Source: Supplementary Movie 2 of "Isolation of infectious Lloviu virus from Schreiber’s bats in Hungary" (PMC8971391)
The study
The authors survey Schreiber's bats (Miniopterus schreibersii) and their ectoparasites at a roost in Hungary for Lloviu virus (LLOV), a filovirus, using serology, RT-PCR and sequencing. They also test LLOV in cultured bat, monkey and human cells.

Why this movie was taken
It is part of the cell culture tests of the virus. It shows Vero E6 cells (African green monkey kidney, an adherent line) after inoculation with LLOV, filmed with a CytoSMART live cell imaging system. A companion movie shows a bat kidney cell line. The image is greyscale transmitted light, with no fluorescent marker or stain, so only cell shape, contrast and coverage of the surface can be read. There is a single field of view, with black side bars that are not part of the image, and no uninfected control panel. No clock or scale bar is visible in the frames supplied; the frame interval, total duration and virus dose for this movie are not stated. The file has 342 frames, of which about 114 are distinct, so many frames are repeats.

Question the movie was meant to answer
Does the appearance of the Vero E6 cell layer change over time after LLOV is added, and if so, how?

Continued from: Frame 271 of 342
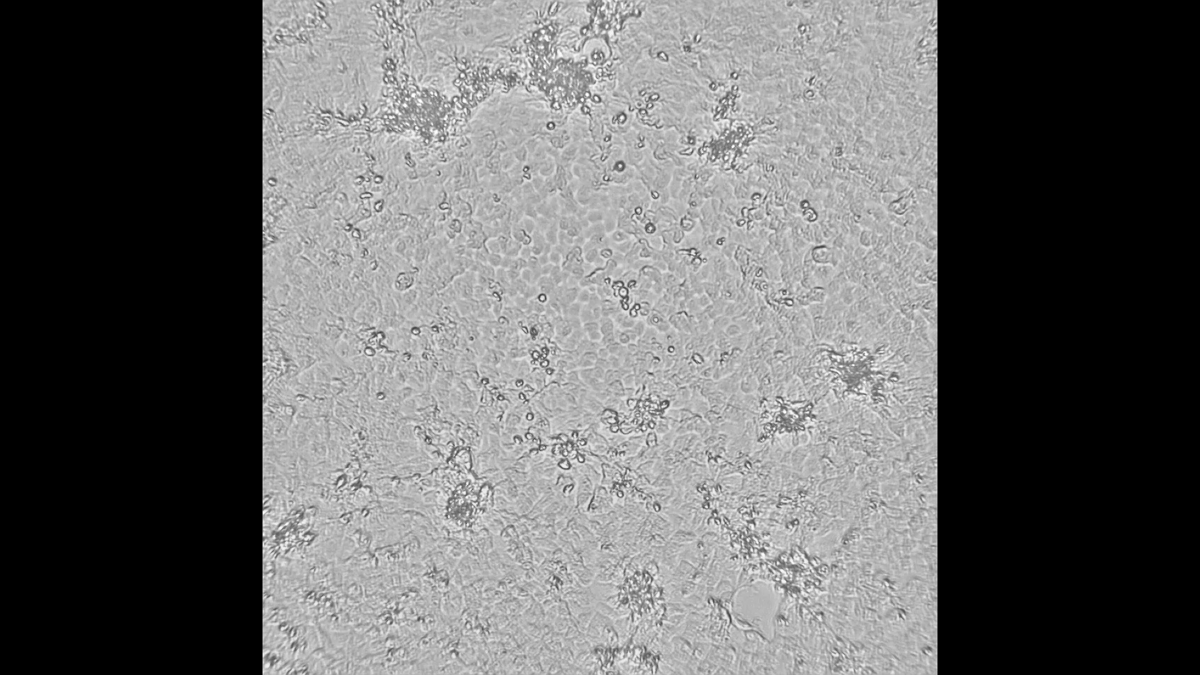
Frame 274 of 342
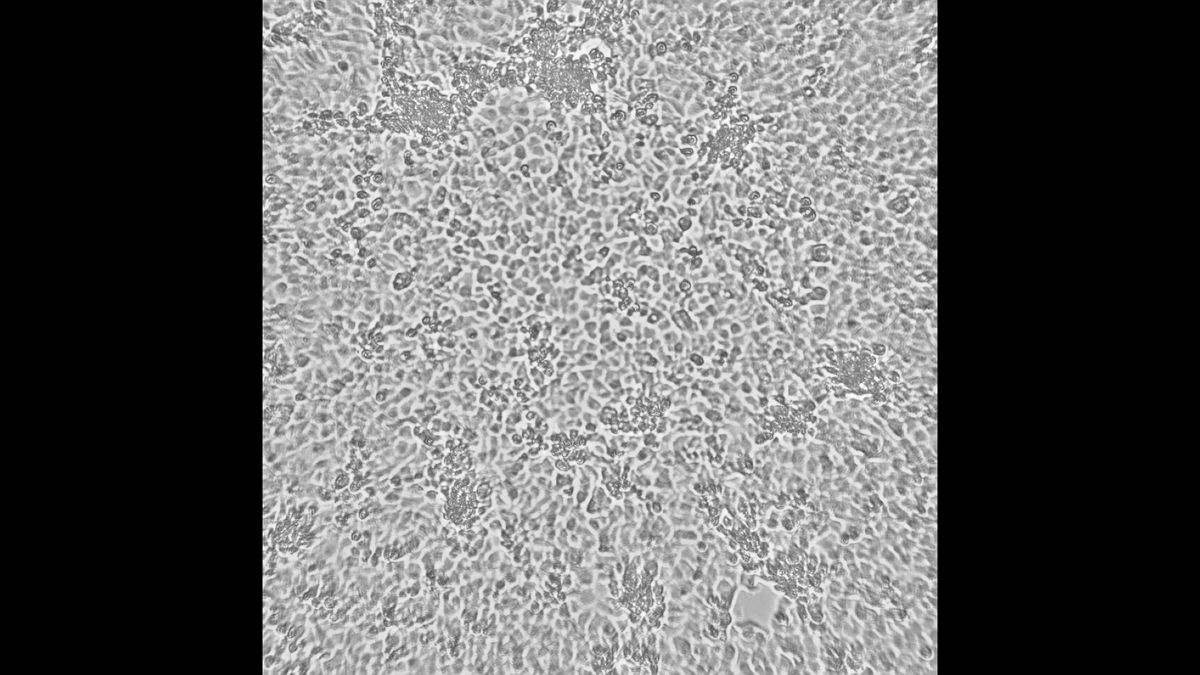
The sheet probably changed little in this one short step, because the heaps, bead chains and lowest gap all stay in place while the cobblestone borders brighten everywhere at once. A focal shift explains this best. Abrupt cell shrinkage could also widen bright borders, but it should pull the gap open, and the gap does not widen. It loses only its narrow tail, next to the elongated cell along its lower rim, which may be settling into that space. The return of the frame 1 look also makes a focus change, rather than cells flattening as they warmed, the likelier cause of the fading at frame 4.

The new contrast shows that Vero E6 cells still form a nearly continuous layer between the foci, even where the surface had looked featureless, so late damage is patchy rather than a general loss of the monolayer. Beneath the arc of upper heaps, cells look broader and paler than elsewhere; they may have spread to cover space left as neighbours were drawn into the heaps. Persistent coverage does not mean these cells are uninfected, since LLOV could replicate in them without changing their shape.

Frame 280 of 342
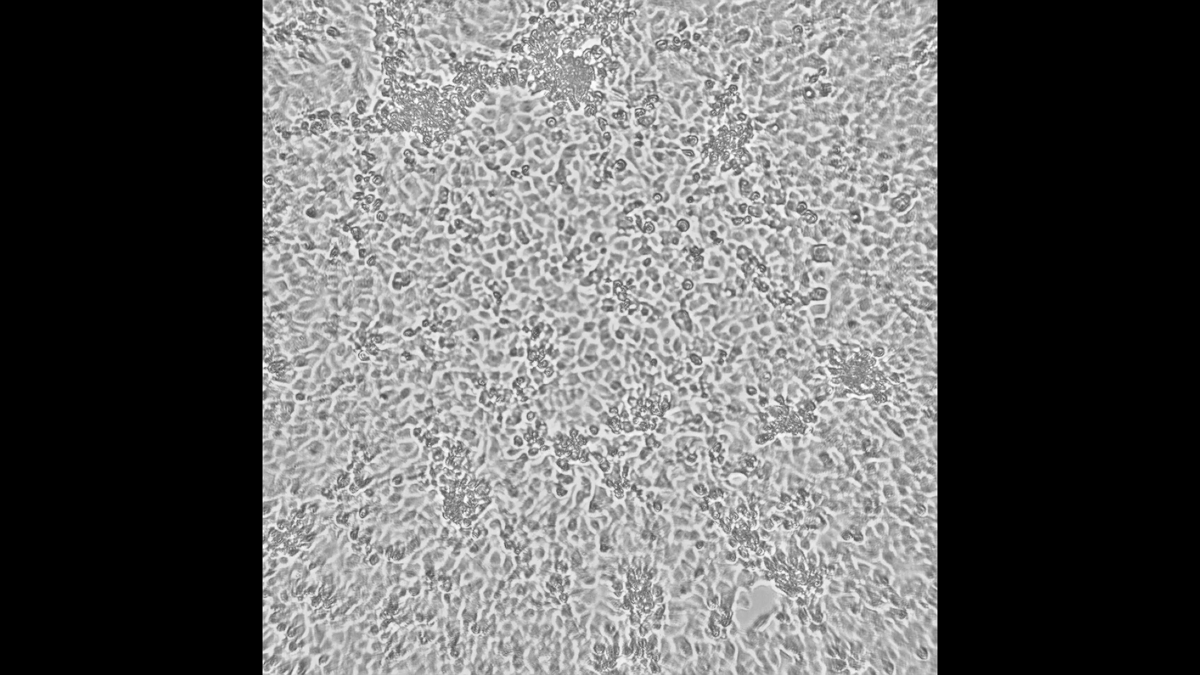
The heaps keep their positions while cells at their edges continue to rearrange, so the damage is developing slowly now rather than jumping to new regions. The right upper heap packs into a denser core, and the clear-centred structure beside it loses its rounded outline as beaded cells crowd around it. This favours a small opening being reshaped by neighbours over a stable swollen cell, without proving it. The left upper heap's outward string gains length, through further rounding or cells dragged along it.

The lowest gap shrinks by roughly a sixth as cells move in from two sides: the elongated, dark body already on its lower rim thickens and swings inward, and another cell bulges from the opposite rim. A small bright oval near the chain above it opens from a thin slit and may be a new hole.

In the cobblestone, one round cell comes and goes, as in mitosis or drift, whereas another gains a round partner that stays, through division or a second cell rounding. The cobblestone remains nearly continuous, so LLOV-related damage, if that is the cause, is still patchy.

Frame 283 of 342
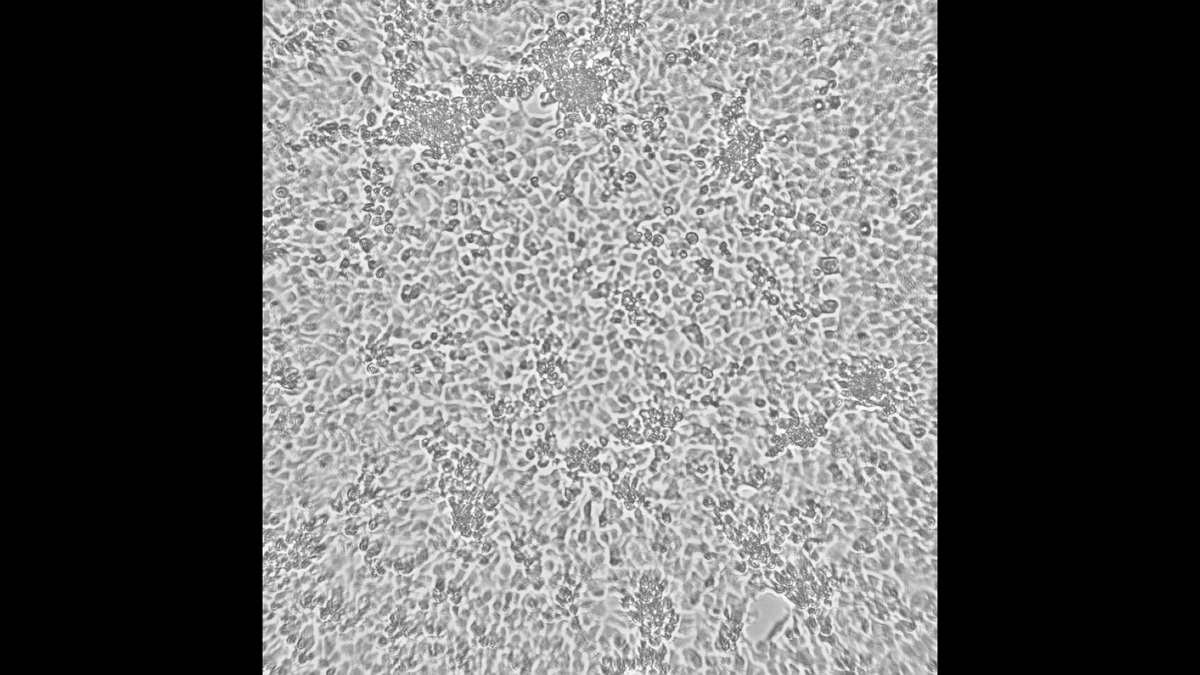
The heaps are still pulling on the sheet around them, and a new opening now lies beneath the bridge between the two large upper heaps. Its spiky rim suggests flat Vero E6 cells there are retracting while thin strands still hold them to the bridge. These are the broad, pale cells I suggested had spread to cover space, so that cover was thin and has partly failed. Beside the right upper heap, the clear-centred opening has disappeared among packed beaded cells, supporting a hole that neighbours could fill.

The lowest gap becomes a smoother oval and regains some area as the cell that bulged in on one side withdraws, as rim tension would produce; the dark body remains on its lower rim. The small bright oval above it stays open at about the same size.

All these changes fall in one step, with the whole field shifted together, so the plate probably moved and filming may have paused; their speed cannot be judged. The cobblestone still persists between foci, leaving LLOV damage or crowding-related death as possible causes.

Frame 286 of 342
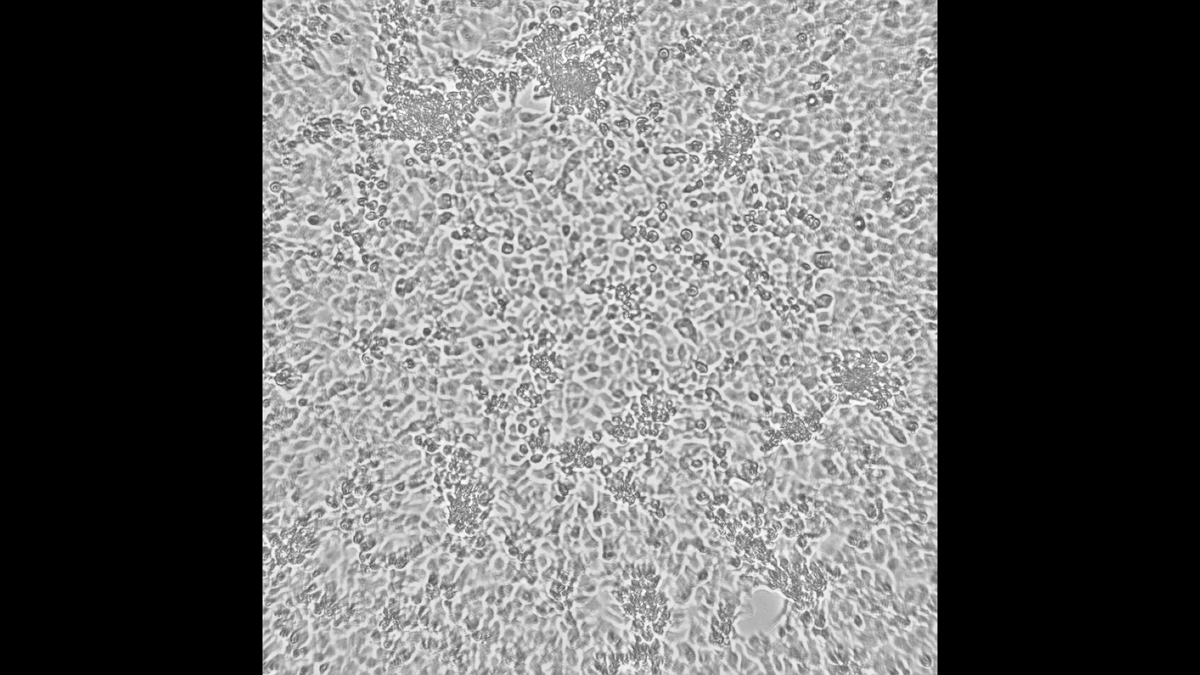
The heaps are still tugging on the flat Vero E6 cells attached to them. The opening beneath the bridge between the two large upper heaps has become broader and more sharply spiked, with bright strands running from the bridge into the sheet. This supports retraction of thinly spread cells that remain tethered, and the right heap above it looks more tightly packed.

The lowest gap widens by about a third and gains a notch on one side. The elongated dark body on its lower rim has faded to a thin edge, so that cell probably flattened, was pulled back or detached rather than filling the hole. The small bright oval above stays open as a slanted slit.

Other foci keep their positions relative to one another and the cobblestone still joins them, so there is no sudden spread of damage. The whole field shifted again in this single step, so the plate may have moved and rates remain uncertain. Local tension is the clearest process here; whether LLOV or crowding drives it stays open.

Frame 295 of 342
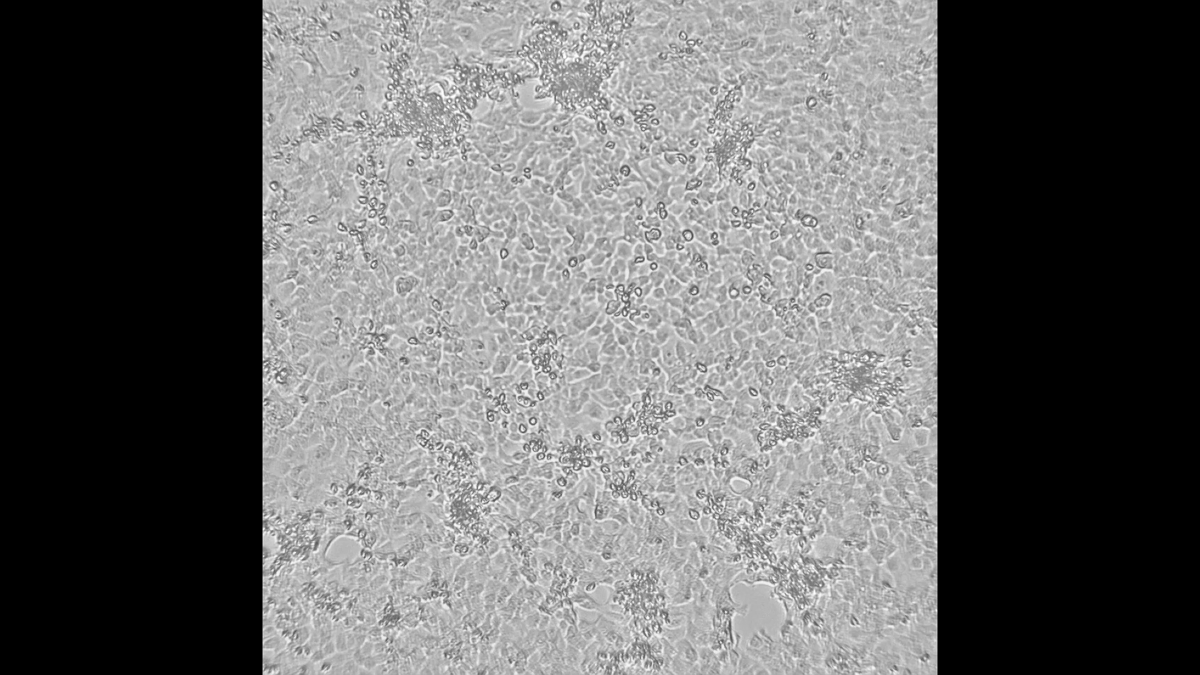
The flat sheet is giving way again beside several heaps, so its ability to reseal holes no longer keeps pace everywhere. A pale, thin area next to the heap at the lower left opens into a small angular patch and ends as a round hole with a smooth rim, as expected when Vero E6 cells retract and tension then evens the edge. The lowest gap enlarges around the middle of the interval into a squarer, irregular hole, and the opening beneath the upper bridge loses much of its spiky fringe, probably because tethering strands snapped or were pulled in. A smaller opening also appears against the left upper heap.

Openings bordering heaps suggest that contracting clusters pull on thinly spread neighbours, although cell loss could contribute. The abrupt final fading of borders is another focal shift; it makes rounded cells stand out, so it is not evidence of new rounding. The cobblestone remains continuous between foci. Patchy late LLOV damage would fit, but so would crowding-related contraction.

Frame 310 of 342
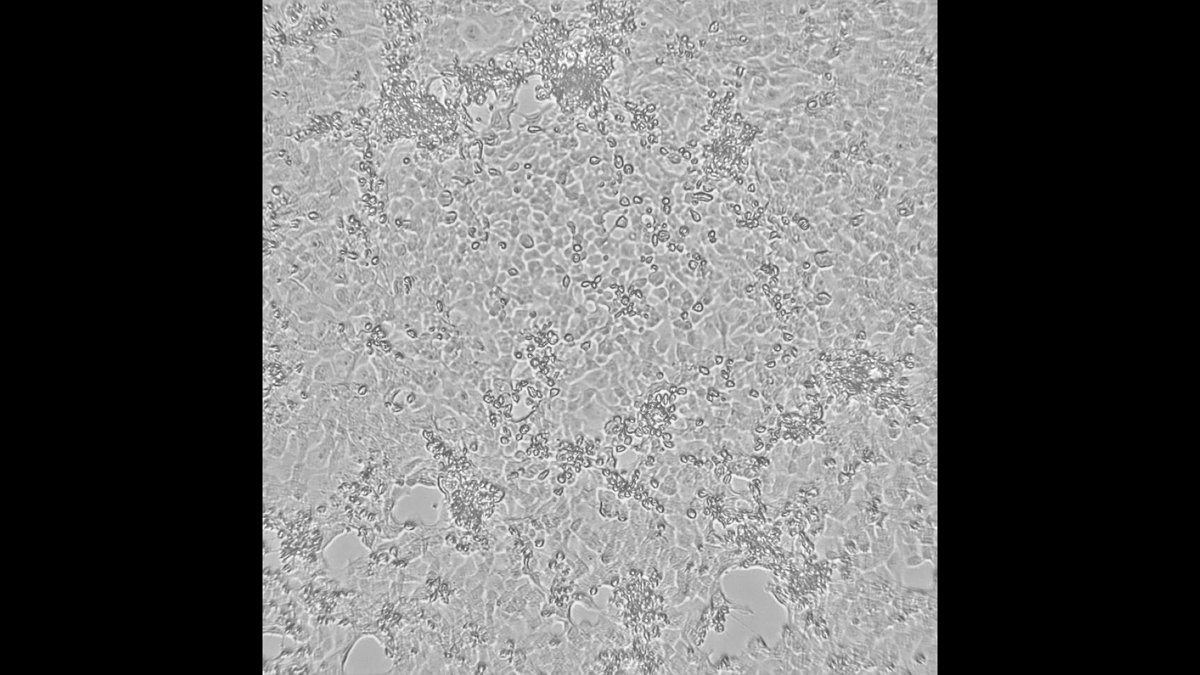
The sheet is now tearing faster than its cells can reseal it, mostly where thin, flat Vero E6 cells border contracting heaps. An opening appears first behind a small cluster beside the lowest gap. Then a hole appears at the lower edge of the field and another on the flank of the lower-left-centre heap, and both widen steadily. The lowest gap joins the opening behind the cluster, then broadens abruptly into a large arched space more than half as big again as before, with the tethered cluster and fine strands left at one side. Smooth, concave rims suggest tension borne between the remaining attachment points. Beneath the upper bridge, cells draw into strands as the opening spreads sideways.

A small gap also forms inside a ring of rounded cells in the lower cobblestone, so openings are no longer confined to the largest heaps. Most of the central sheet holds, though scattered rounded cells persist there.

My earlier remark that heaps leave no bare clearings no longer holds. Weakened adhesion in LLOV-infected cells would explain this late failure. Contraction in an aged, overcrowded culture could too, although others report keeping Vero E6 cells unpassaged for up to two weeks without a cytopathic effect (PMC8849519).

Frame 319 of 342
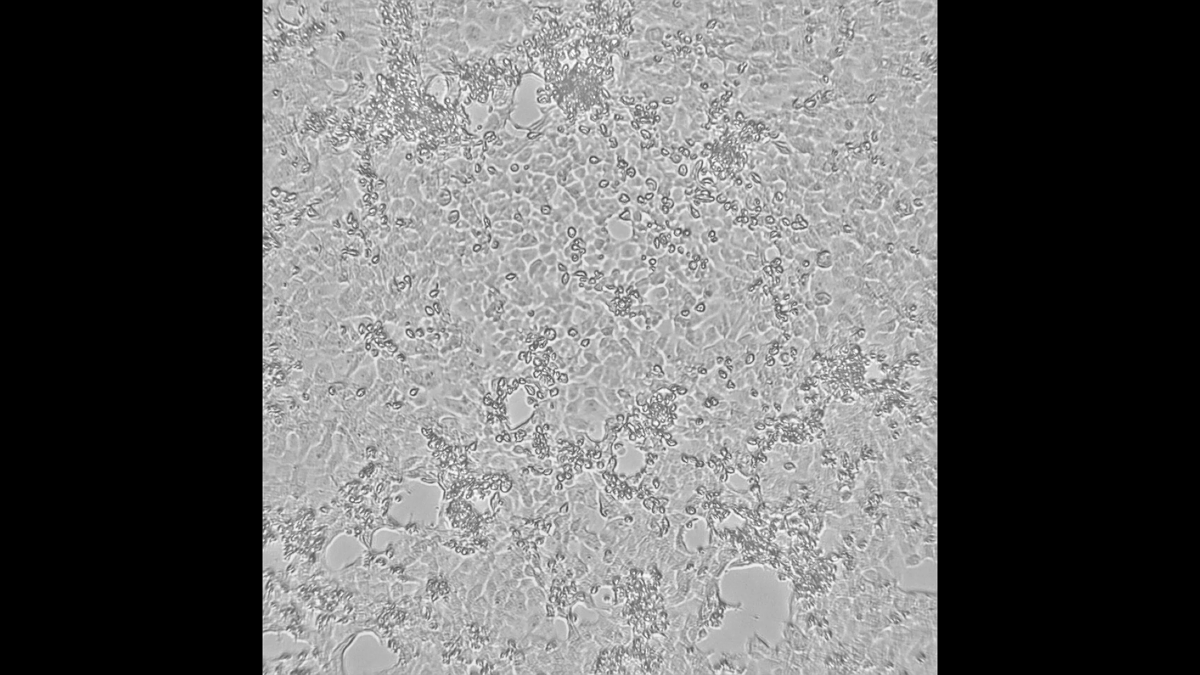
The Vero E6 sheet is now opening from within its cobblestone, while the largest hole keeps widening, by about a fifth or more, at close to its earlier pace. The gap inside the ring of rounded cells stays small at first, then widens abruptly midway into a clear oval. A second gap, below the neighbouring cluster, grows more steadily until beaded cells line its rounded rim. A small round hole also appears higher up, in cobblestone well away from any large heap, beside one rounded cell. Cells bordering these holes probably round up, lose their grip and let neighbours pull the edge outward; a cell lost by detachment could start the same process.

The heaps are being reshaped too: the lower-left-centre heap loosens around a new cavity, and openings appear within and beside the heap above the lowest gap. Beneath the upper bridge, strands and spikes give way to smoother oval holes, as rim tension would produce.

Failure beside rounded cells at separate sites fits LLOV weakening adhesion, but crowding-related death could do this too. Much of the sheet still covers the plastic.

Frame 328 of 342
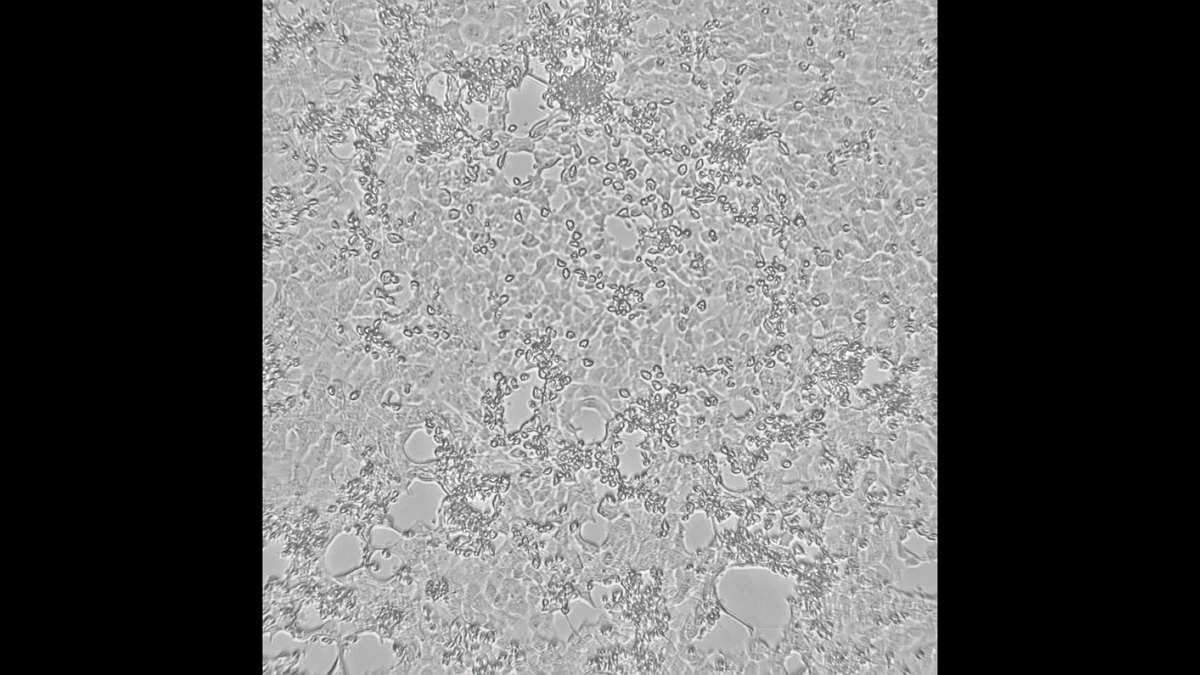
The Vero E6 sheet is now opening at many new sites, while the largest existing hole is reshaped more than enlarged. Little changes at first; then a second hole appears just below the opening under the upper bridge, with others in the lower cobblestone and among the rounded cells to its right. In the last step, two openings that had begun as small crescents round up and widen sharply, one between the ringed gap and its neighbouring cluster, the other above the lower-left-centre heap. The ringed gap lengthens, and the small hole high in the cobblestone widens. Smooth, rounded rims suggest that once a few cells let go, tension in their neighbours quickly spreads the opening.

Across the lowest gap, where fine threads already hung after it tore open, a stub on the rim lengthens along a thread, thickens into an arm and swings down to a cell on the lower rim, dividing the space. It could be a leftover tether drawn taut or a cell extending along it; either way, attached cells still exert force across the hole, without sealing it.

Multifocal late failure fits widespread LLOV damage to adhesion, but ageing or crowding remains possible; much cobblestone still holds.

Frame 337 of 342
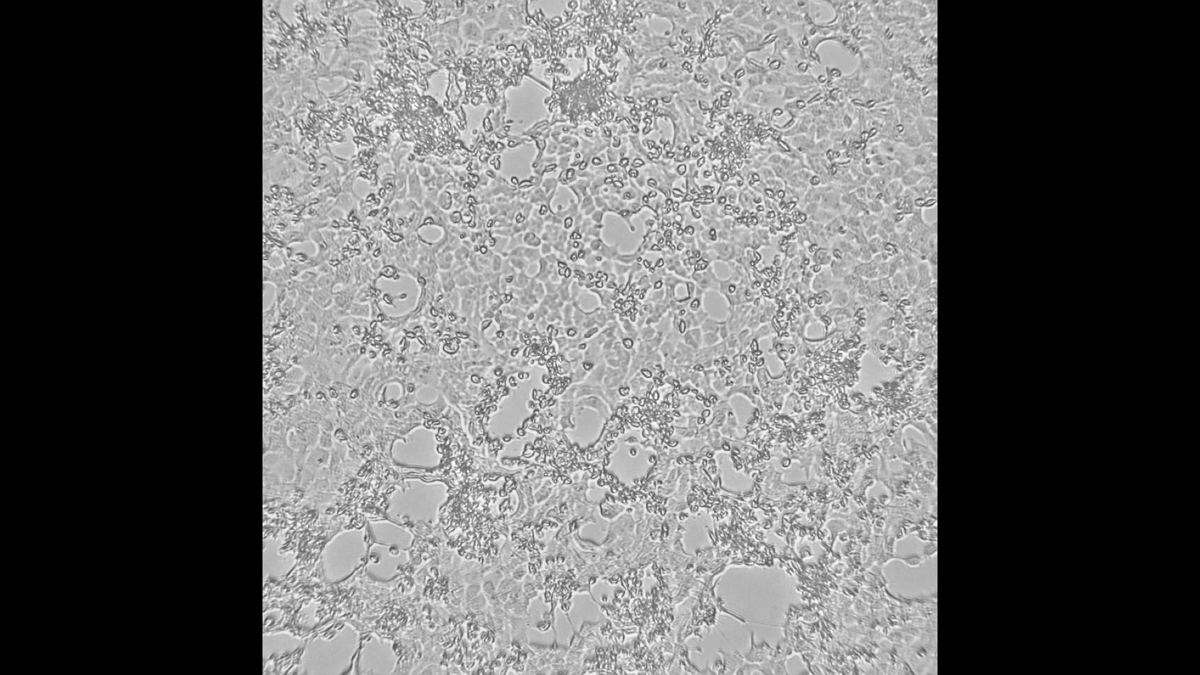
The Vero E6 sheet is now perforating across most of the field, including cobblestone that had stayed whole. Smooth oval holes open in the central cobblestone and high on the right in the first step, more follow in every step, and the upper-right one widens steadily. Several rims have few or no rounded cells, so flat-looking cells can also lose their grip. That qualifies my earlier link between new holes and rounding neighbours.

Older holes grow too: the lowest by about a fifth, the high cobblestone gap steadily, and the one below the ring's neighbouring cluster becomes rounder, with a round cell left inside, probably one that failed to retract with its neighbours. The arm across the lowest gap has let go of the lower rim and shortened to a stub, with fine threads left behind, as a tether would when it snaps under tension.

Such widespread opening fits adhesion failing across a largely LLOV-infected layer under tension, though without a control, ageing or crowding could contribute. Attached cells still separate the holes and cover most of the plastic.

